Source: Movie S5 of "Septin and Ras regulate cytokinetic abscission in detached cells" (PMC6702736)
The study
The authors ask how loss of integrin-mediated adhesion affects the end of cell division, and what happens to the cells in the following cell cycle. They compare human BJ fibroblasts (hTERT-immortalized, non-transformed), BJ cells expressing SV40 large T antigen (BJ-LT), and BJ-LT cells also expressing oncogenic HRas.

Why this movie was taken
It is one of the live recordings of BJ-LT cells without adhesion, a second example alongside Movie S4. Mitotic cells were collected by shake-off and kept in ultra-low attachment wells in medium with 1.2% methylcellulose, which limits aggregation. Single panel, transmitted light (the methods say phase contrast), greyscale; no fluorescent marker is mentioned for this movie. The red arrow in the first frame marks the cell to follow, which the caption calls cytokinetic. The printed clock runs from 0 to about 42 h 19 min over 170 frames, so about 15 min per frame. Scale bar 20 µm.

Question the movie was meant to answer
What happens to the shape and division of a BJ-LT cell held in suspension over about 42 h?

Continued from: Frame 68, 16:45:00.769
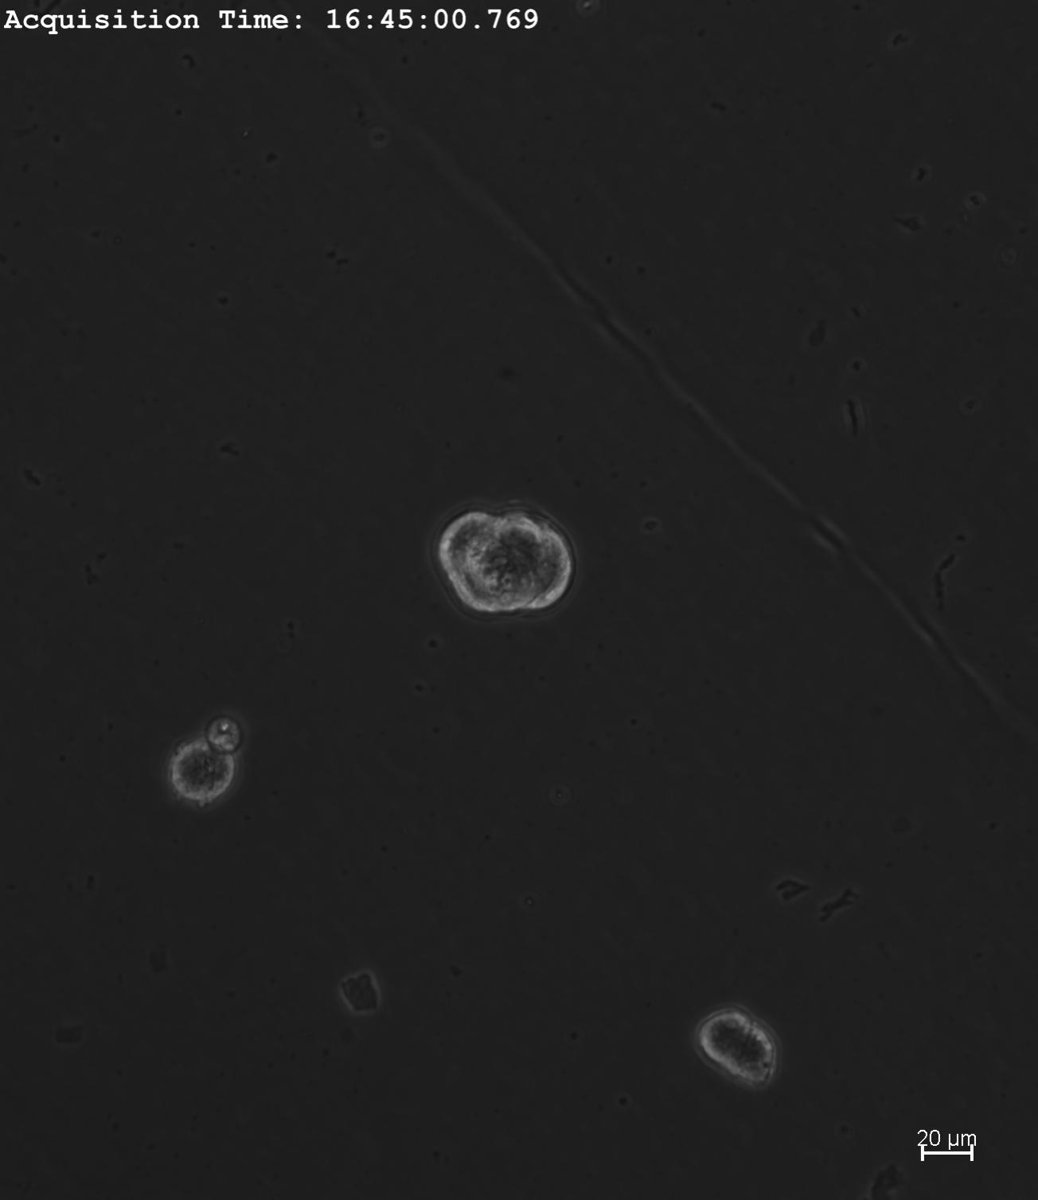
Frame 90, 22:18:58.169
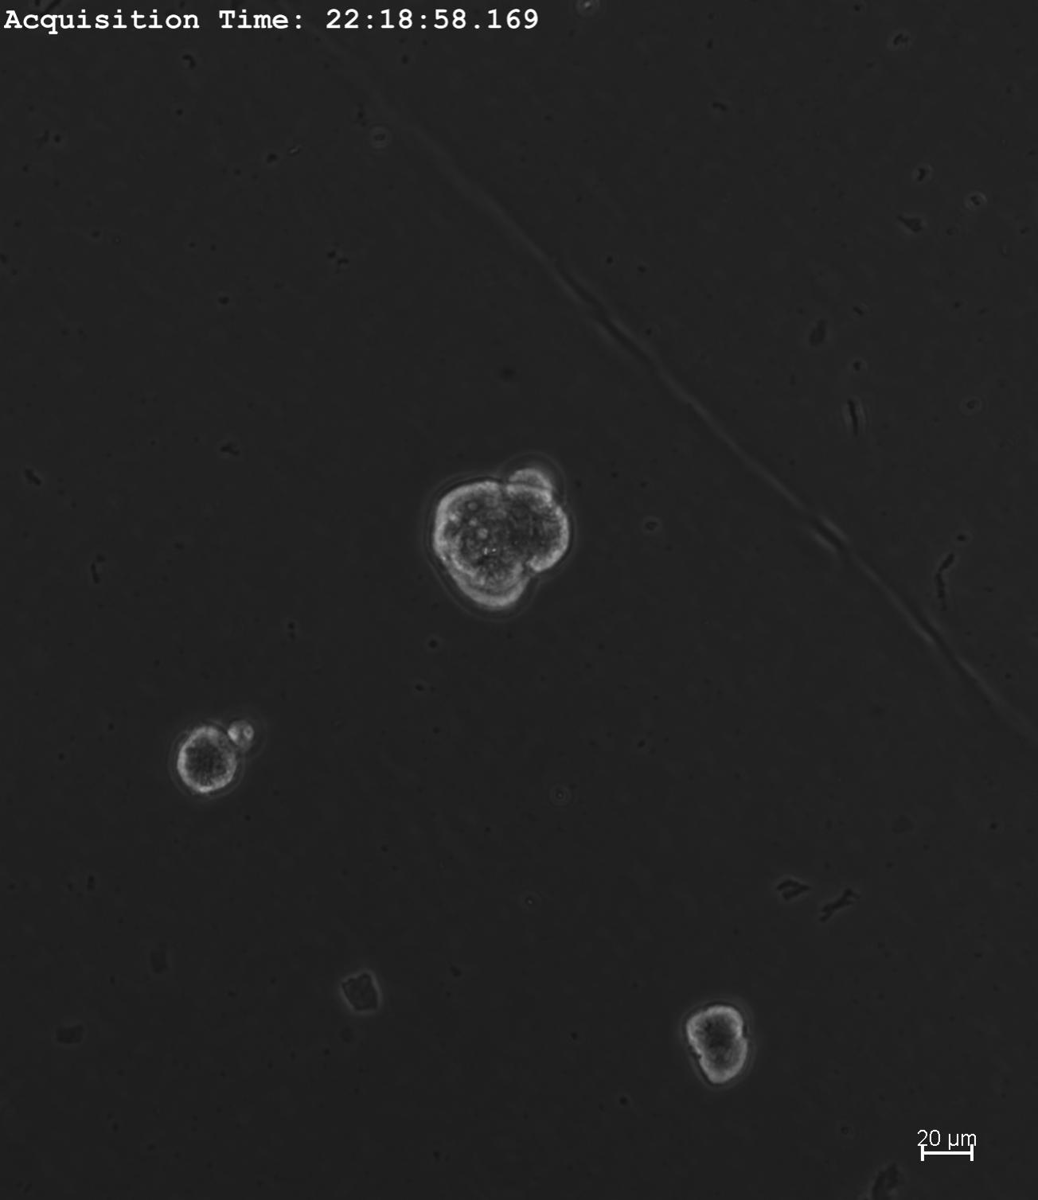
The arrowed cell opens out into a chain of lobes, which then fold back together. It turns from an oval to a nearly end-on view by 18 h 30 min and shows two smooth, rounded lobes with a deep cleft at 19 h 30 min. By 20 h 19 min it has stretched to about 50 µm, and at 20 h 34 min three lobes lie in line, the last joined by a narrow neck, while small blebs dot the surface. Tumbling cannot lengthen a body 30–36 µm long, so the lobes really moved apart. By 21 h 19 min they are broadly apposed again, and the cell is now about 31 by 24 µm, notched on both sides.

A second mitosis is a good candidate. In another large-T fibroblast line, bilobed cells loosen their lobe contacts on entering mitosis and form bead-like chains (PMC3741384). No chromosomes are visible, however, and hTERT-only BJ cells in suspension also push out round lobes, so large blebs or cortical contraction could explain the chain.

The neighbour reshapes in the same hour: a furrow crosses it at 19 h 45 min, two rounded lobes persist until about 20 h 34 min, and it is round again now. If both cells left mitosis together, shared cycle timing could explain this. The aggregate extrudes a rounded lobe and blebs but stays cohesive.

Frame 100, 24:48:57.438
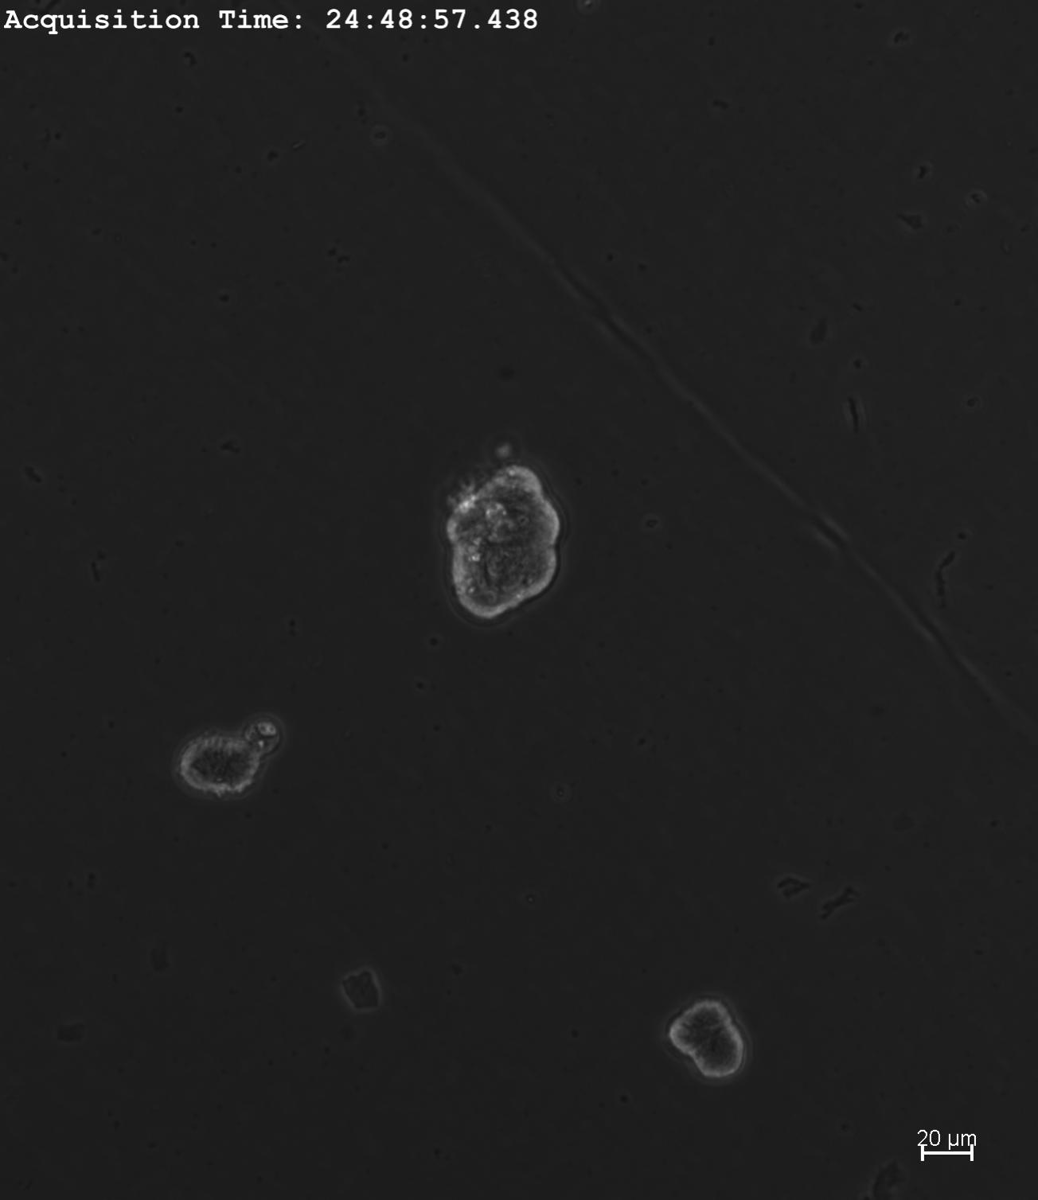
The arrowed cell keeps its two halves together for another two and a half hours and does not repeat the strong stretch seen at 20 h 34 min. It passes from notched to compact and is a smooth oval at 24 h 19 min. It then shows two lobes with dark centres, a seam between them and a deep notch on one side. The old division plane therefore probably persists through the smooth views, hidden by tumbling or by the lobes pressing together. Tethered daughters still fit best, but a partly constricted, shared cytoplasm remains possible; neither abscission nor a new mitosis is shown.

The neighbour's companion separates visibly at 22 h 49 min and is back in contact 15 minutes later, which supports a loose tether. The neighbour then lengthens from a sphere to about 30 by 23 µm with a scalloped, probably blebbing margin.

The aggregate extrudes rounded lobes, draws them in and elongates. Bright granules and a ragged fringe gather along one edge, so one member may be dying while the rest stay cohesive.

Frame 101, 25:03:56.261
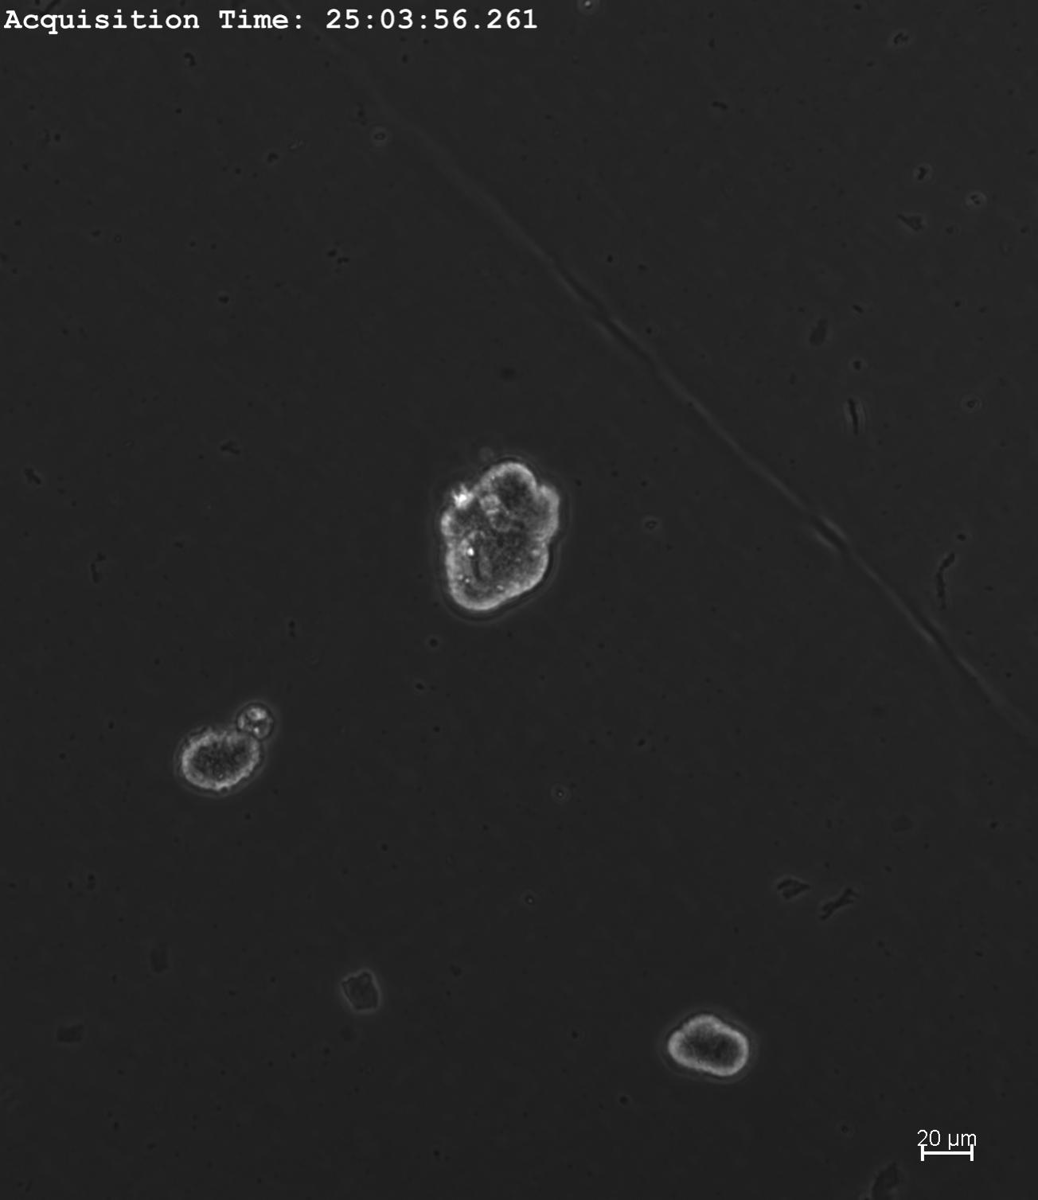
The arrowed cell's two halves stay together, and the cleft that was obvious 15 minutes ago is hidden again. The deep notch and internal seam give way to a capsule of about 30 by 22 µm, with only shallow dips in its flanks and no seam across the dark interior. Its long axis has turned while its length has changed little, so tumbling probably accounts for much of this, although cortical relaxation or tighter pressing of the lobes could contribute. A single smooth view still cannot separate tethered daughters from a shared cytoplasm.

The neighbour stays oval with a finely scalloped margin, which suggests continuing cortical activity. Its companion shifts along its flank without detaching and is a small sphere holding a few bright granules, as a dying body would be.

The aggregate deepens the notches around two lobes at one end, probably as individual cells round up or bulge while keeping their cell–cell contacts. Its ragged fringe becomes a compact, bright tuft, consistent with local damage, though sharper focus may exaggerate the brightness.

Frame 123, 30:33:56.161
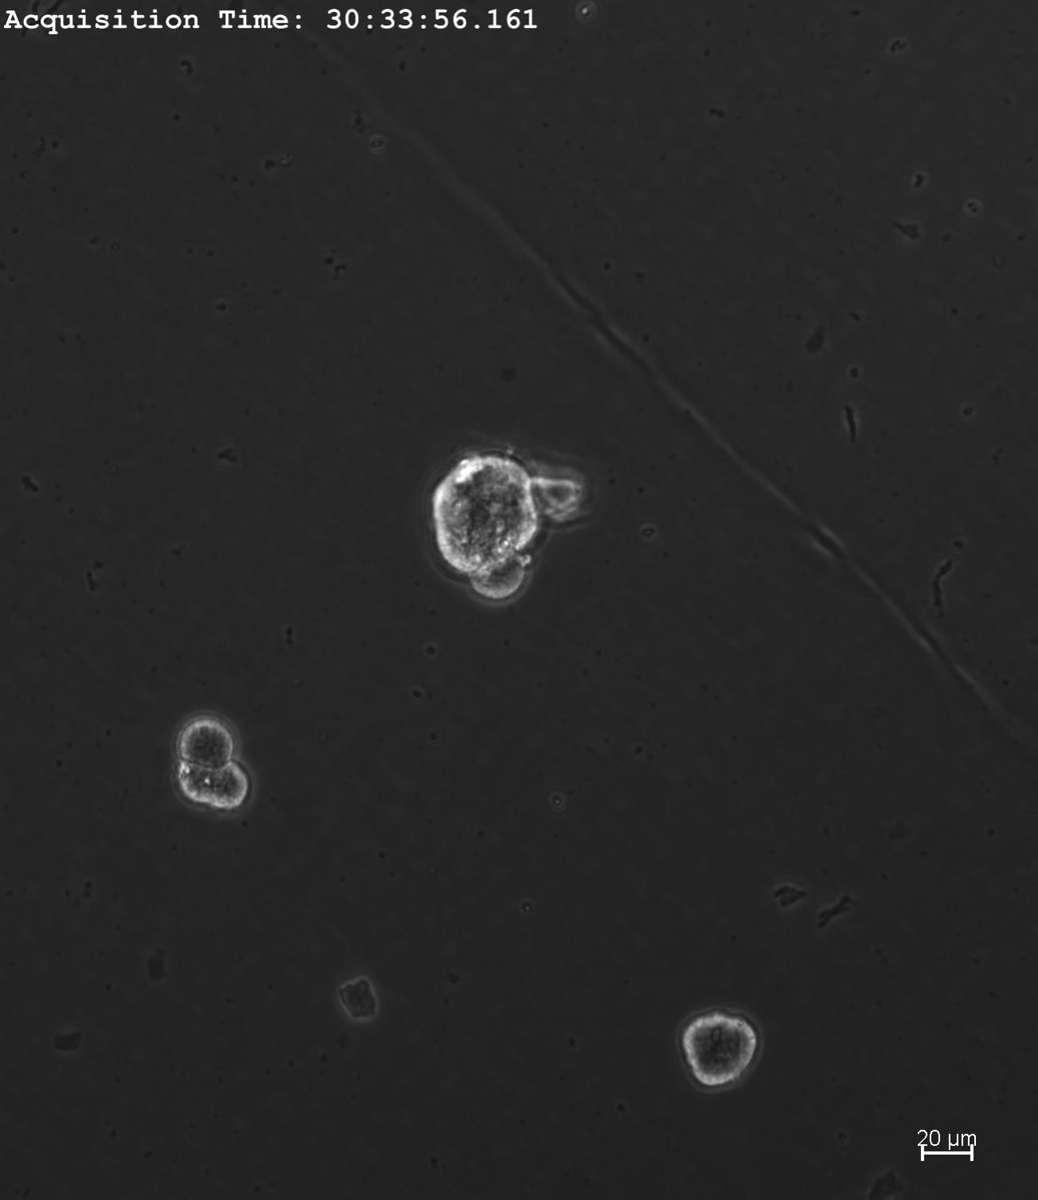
The arrowed cell opens into a chain a second time, and again comes back together. At 25 h 49 min a smooth sphere meets a bleb-covered lobe across a deep cleft. By 26 h 04 min there is a bent chain about 50 µm long, with a smaller middle lobe between two larger ones and vigorous blebbing at one end. At 26 h 49 min it is a dumbbell with a broad waist; an hour later it is shorter with a side lobe, and it ends as a rounded triangle about 29 µm across. Rounding, blebbing and lobes in line fit a second mitosis without abscission, in one or both halves of a bilobed cell. Two chains within six hours cannot both be ordinary successive cycles, so at least one may be large blebs or cortical contraction, unless the halves divided at different times. No chromosome plate is visible.

The neighbour tapers around its shrinking companion, which flattens against its flank at 27 h 04 min, is a granular patch at 27 h 19 min and is no longer distinct by 27 h 34 min; engulfment, breakdown or concealment could explain this. An inclusion visible inside the neighbour from 26 h 19 min is not that companion, which was still outside. The neighbour rounds up, then shows two main lobes with a sharp seam: cytokinesis, or another transient lobe.

The aggregate compacts, then extrudes two paler bodies, probably blebs or protruding cells.

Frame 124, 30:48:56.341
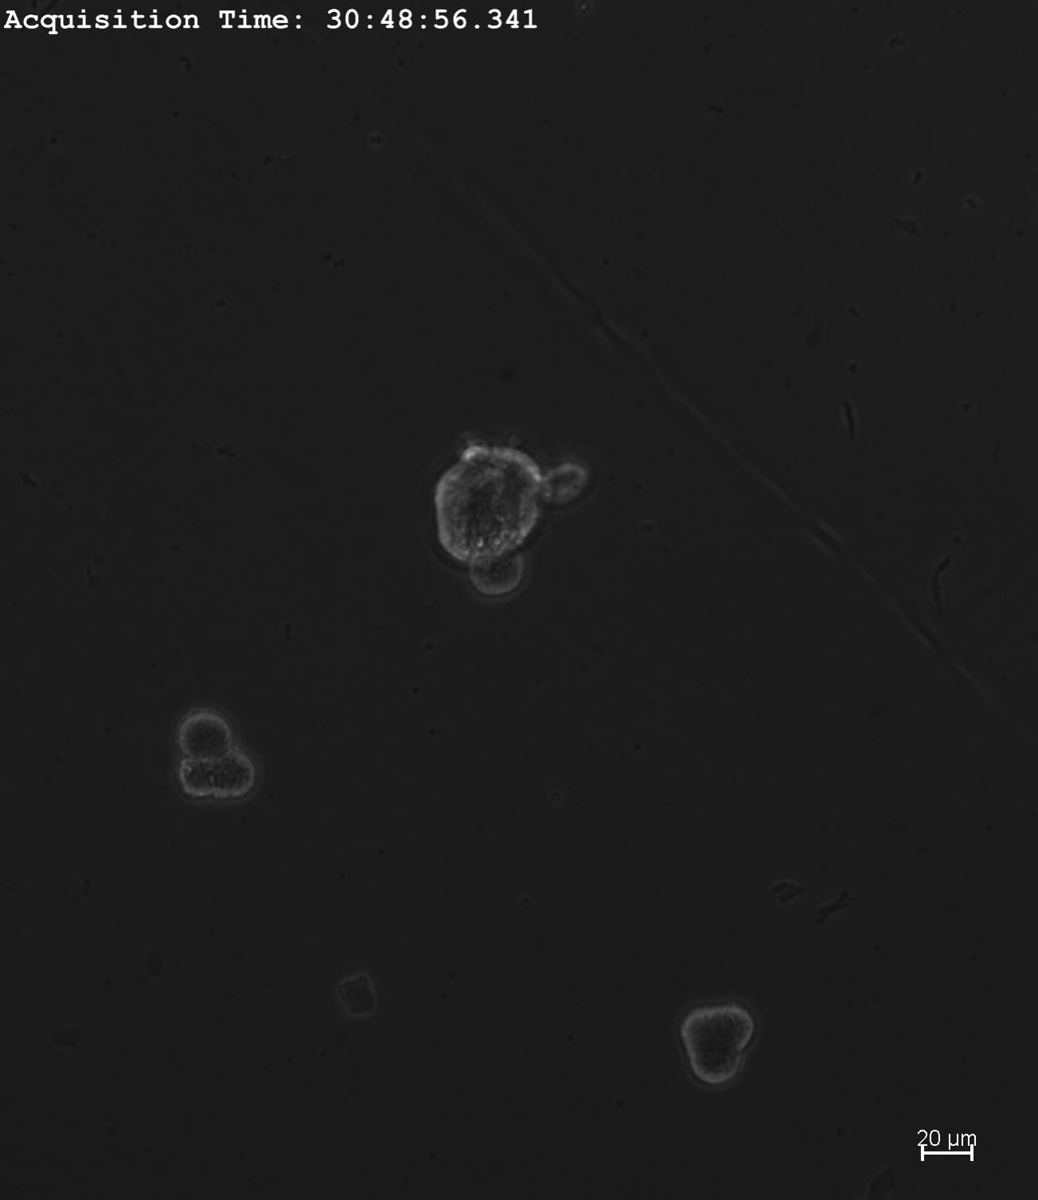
The arrowed cell shows a cleft again, but only on one side. Its rounded triangle becomes heart-shaped within 15 minutes, about 31 by 28 µm, with a notch in one flank between a broad lobe and a narrower one. The notch does not cross the dark interior. Local cortical contraction could make it, or lobes already divided may be pressed together with one junction turned into view; this frame cannot choose. The unequal lobes cannot show whether a new, multipolar mitosis has happened.

The neighbour keeps the seam between its round lobe, about 20 µm across, and the granular one, and the indentation beside it deepens. That makes a passing bulge less likely, but two cells are not proven. The granular part widens to about 29 µm and develops a shallow dip, so the body now looks three-lobed.

The aggregate's angular side body becomes a smooth oval on a narrow neck, probably as cortical tension rounds a bleb or a loosely attached cell. The whole field dims together, so fading does not indicate death.

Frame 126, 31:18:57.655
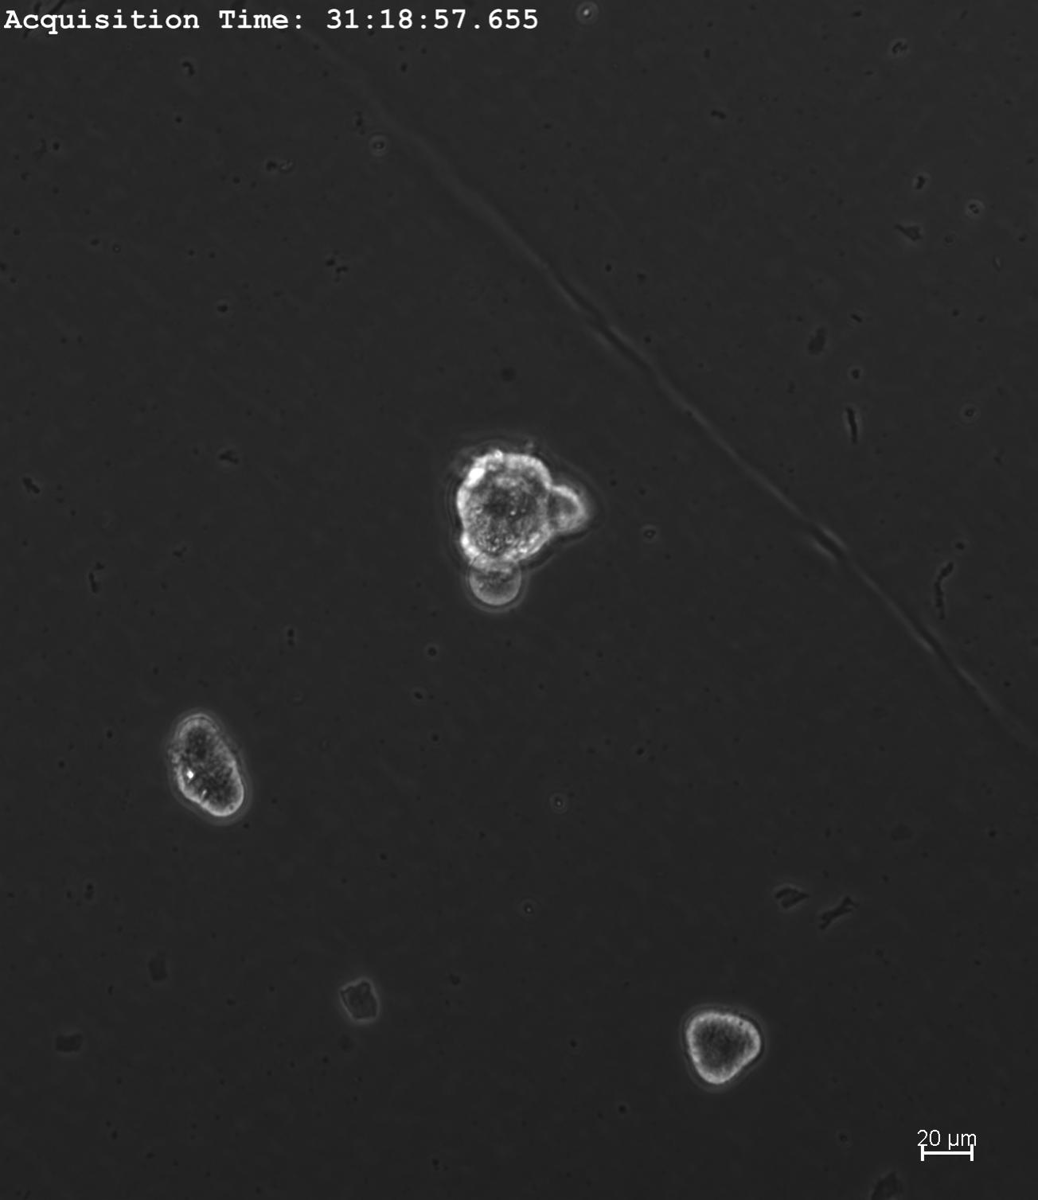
The neighbour nearly loses the division-like seam within 30 minutes, but its round lobe is not clearly reabsorbed. By 31 h 04 min the smooth sphere has a paler, irregular, bleb-like margin and presses into the granular part. Now the two form one oval of about 41 by 24 µm with no distinct seam, although the former lobe still stands out as a paler, bleb-edged end. The outline is about as large as the earlier lobes together, which fits pressing together or merging better than one lobe hiding behind the other. A regressing furrow, a large bleb being drawn in, or two tightly pressed cells could look like this. The bright internal granule is weak evidence of companion debris, because a similar granule lay inside this cell hours before the companion disappeared.

The arrowed cell becomes a three-cornered body with shallow notches, then a smooth rounded triangle about 30 µm across. Uneven cortical contraction, pressing together of several lobes, or rotation could do this; multipolar mitosis is not shown.

The aggregate draws its stalked side body against itself, and that body then broadens into a blunt cone. Its other lobe stays attached.

